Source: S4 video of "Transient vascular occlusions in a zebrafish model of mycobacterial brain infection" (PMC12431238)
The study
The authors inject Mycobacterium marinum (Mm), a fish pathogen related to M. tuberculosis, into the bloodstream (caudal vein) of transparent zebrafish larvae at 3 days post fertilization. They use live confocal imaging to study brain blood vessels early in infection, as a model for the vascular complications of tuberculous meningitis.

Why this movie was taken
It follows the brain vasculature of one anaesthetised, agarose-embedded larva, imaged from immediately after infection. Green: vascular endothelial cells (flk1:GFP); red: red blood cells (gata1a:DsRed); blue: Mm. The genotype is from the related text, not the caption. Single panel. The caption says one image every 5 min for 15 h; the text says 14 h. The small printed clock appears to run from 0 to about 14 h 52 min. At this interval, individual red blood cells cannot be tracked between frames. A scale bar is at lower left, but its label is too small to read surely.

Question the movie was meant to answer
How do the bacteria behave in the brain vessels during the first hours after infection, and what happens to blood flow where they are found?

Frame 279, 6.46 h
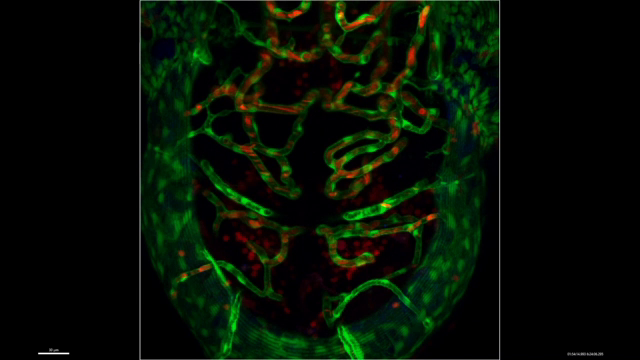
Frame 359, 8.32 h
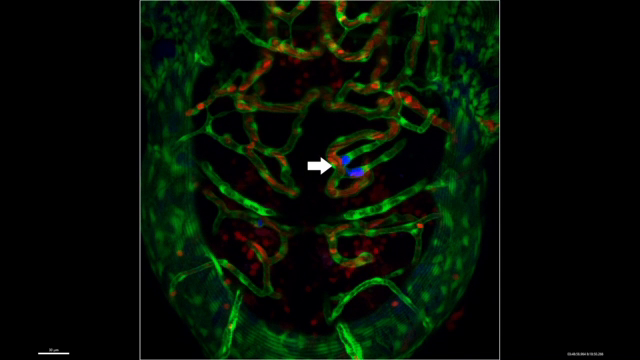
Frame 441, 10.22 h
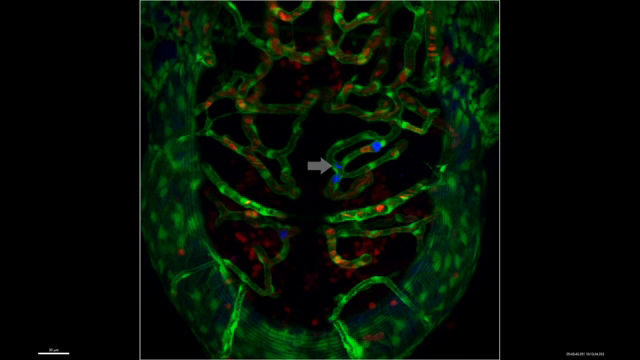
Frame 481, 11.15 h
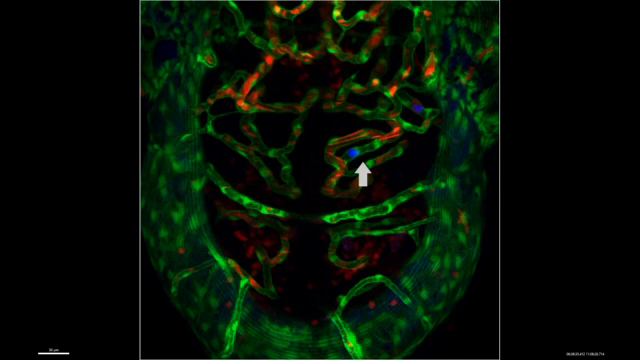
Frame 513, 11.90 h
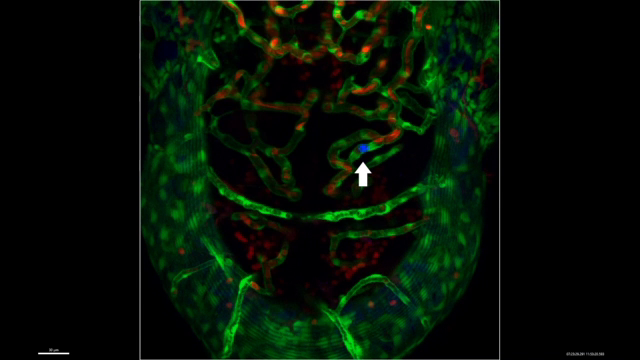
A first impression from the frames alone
The loop loses red cells shortly before Mm becomes visible in it. Seen: the loop emptied at about 7.3-7.45 h with no Mm in view, while neighbouring capillaries stayed filled, and Mm reached the fork at 7.57 h. At 10.18 h it emptied with only a faint Mm trace in the bend, before clear Mm at the fork. The outer limb also began to empty just before Mm was seen at 11.57 h. Inference: a plug approaching through an upstream vessel outside the imaged depth could starve the loop first. Alternatively, low flow from constriction or unstable loop haemodynamics comes first and lets bacteria settle, which would reverse cause and effect.

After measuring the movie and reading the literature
Brain capillary loop sometimes empties before bacteria appear
In one infected fish larva a brain capillary loop twice lost most of its red cells shortly before a bacterial clump came into view, but 8 of 10 clump sightings had no such warning one frame earlier, and the likeliest cause, not tested, is a clump already stuck upstream.

The decisive tests cannot be run: the feeding vessel is outside the movie, there is no plasma label, and no uninfected larva was filmed for hours. The sequence can be described; its cause cannot be established.

Of the three episodes listed, one holds in full. At 7.30-7.44 h the loop held no red cells for three time points while most other vessels stayed filled; no Mm was visible in it until 7.57 h. It had not emptied in the preceding 85 points up to 7.15 h. The 11.43-11.52 h episode is partial. At 10.18 h Mm was already in the upstream bend, so emptying did not come first.

As a rule it fails. A low loop came one point before 2 of 10 Mm appearances (p=0.39), and at 13.57 h the loop emptied and refilled with no Mm coming into view. Counted by episode, 2 of 3 were followed by Mm within 10 min (p=0.045) or 15 min (p=0.14); this was defined after seeing the data. Another arcade that received Mm at 3.8 h was not emptied first.

The likeliest reading is a clump upstream of the imaged depth. Clump movement shows flow from bend to fork to limbs. At 9.9-13.2 h, the exit was near-empty in 8 of 10 points with a clump in the path, against 3 of 31 others (shift p=0.024). Frame 475 shows it best.

Evidence against this is substantial. With Mm at the fork at 7.6-8.1 h the exit was near-empty in only 1 of 7 points, making 9 of 17 overall. There the outer limb kept nearly still red cells while the bend and lower limb were empty. That could mean a second clump was holding flow back upstream, as one joined at 8.04 h, or simply that flow had nearly stopped; the movie cannot separate these. Red cells also returned one point before Mm at 7.53 h. Slight narrowing of the bend and mask area was measured, but red bleed-through can mimic it.

I therefore put an upstream Mm plug at about 55%, flow failing first at 20%, and an unlabelled plug at 15%. The paper reports transient occlusion and shows this loop in Fig 3D, skipping from 7:10 to 8:50. GBS microcolonies already show lost perfusion beyond them in zebrafish. What remains new is small: two emptyings before visible Mm in one loop of one larva.

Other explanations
(1) Flow fails first or fluctuates spontaneously, then Mm enters or lodges: about 20%. For: 13.57 h emptying without Mm; nearly still red cells at 335-343 show flow can be very low here; paper scored 12 of 44 uninfected vessels without flow (Fig 2C). Against: 0 emptyings in the first 85 points; 8 of 10 Mm appearances followed a loop not classed as low. (2) Unlabelled plug upstream (leukocyte, thrombocyte, red-cell aggregate): about 15%. For: these are unlabelled or unseen; also covers 13.57 h. Against: none seen. (3) Constriction: under 10%. Bend width 12.9 px at 291-307, 11.2 at 311, 11.2-11.5 at 315-325; lower limb 8.5-8.8 px from 307 to 321; loop mask area fell about 6% (3407 to 3215), and also at 585 (3013 to 2756). These go in the direction of narrowing, but red bleed-through into green can do the same; the outer-limb profile was uninformative; an unseen feeder may constrict. (4) Artefact: under 2%; walls stay sharp and red persists elsewhere. (5) Separate from cause: the link between emptying and arrival may be chance (p=0.045 to 0.51 by definition).

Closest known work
PMC12431238 (opened, source): same movie; transient Mm occlusion and return of flow. Nearest other paper opened: PMC12244714 (passages): in zebrafish, injected dextran failed to perfuse beyond a GBS microcolony and red cells collect at it; same downstream loss, no arrival order. PMC12862661 (passages): circulating Mm attaches to brain endothelium; passages read give no flow order. PMC8754422 (passages): review of capillary stalls by leukocytes or pericytes. Abstract only: PMC5747476, red cells transiently block fine zebrafish vessels; PMC8222393, flow permissive for tumour-cell arrest. Left as new: a description of 2 emptyings before visible Mm in one loop, without a shown cause.

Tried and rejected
'Emptying predicts arrival' as a rule: 2 of 10, p=0.39; only one of several definitions reaches p=0.045, chosen afterwards and uncorrected. 'A visible clump always clears the exit': 9 of 17, and 1 of 7 at 7.6-8.1 h. Repeat in the lower-left arcade before Mm at frame 163: still held red cells at 155-159, upper limb thinned. Global pause: other regions stayed filled. Constriction: small changes, confounded. Other movies as controls: 10 s is too short. The first Mann-Whitney tests (exit p=0.0016, bend p=0.39) ignore serial correlation; the shift test replaces the exit one.

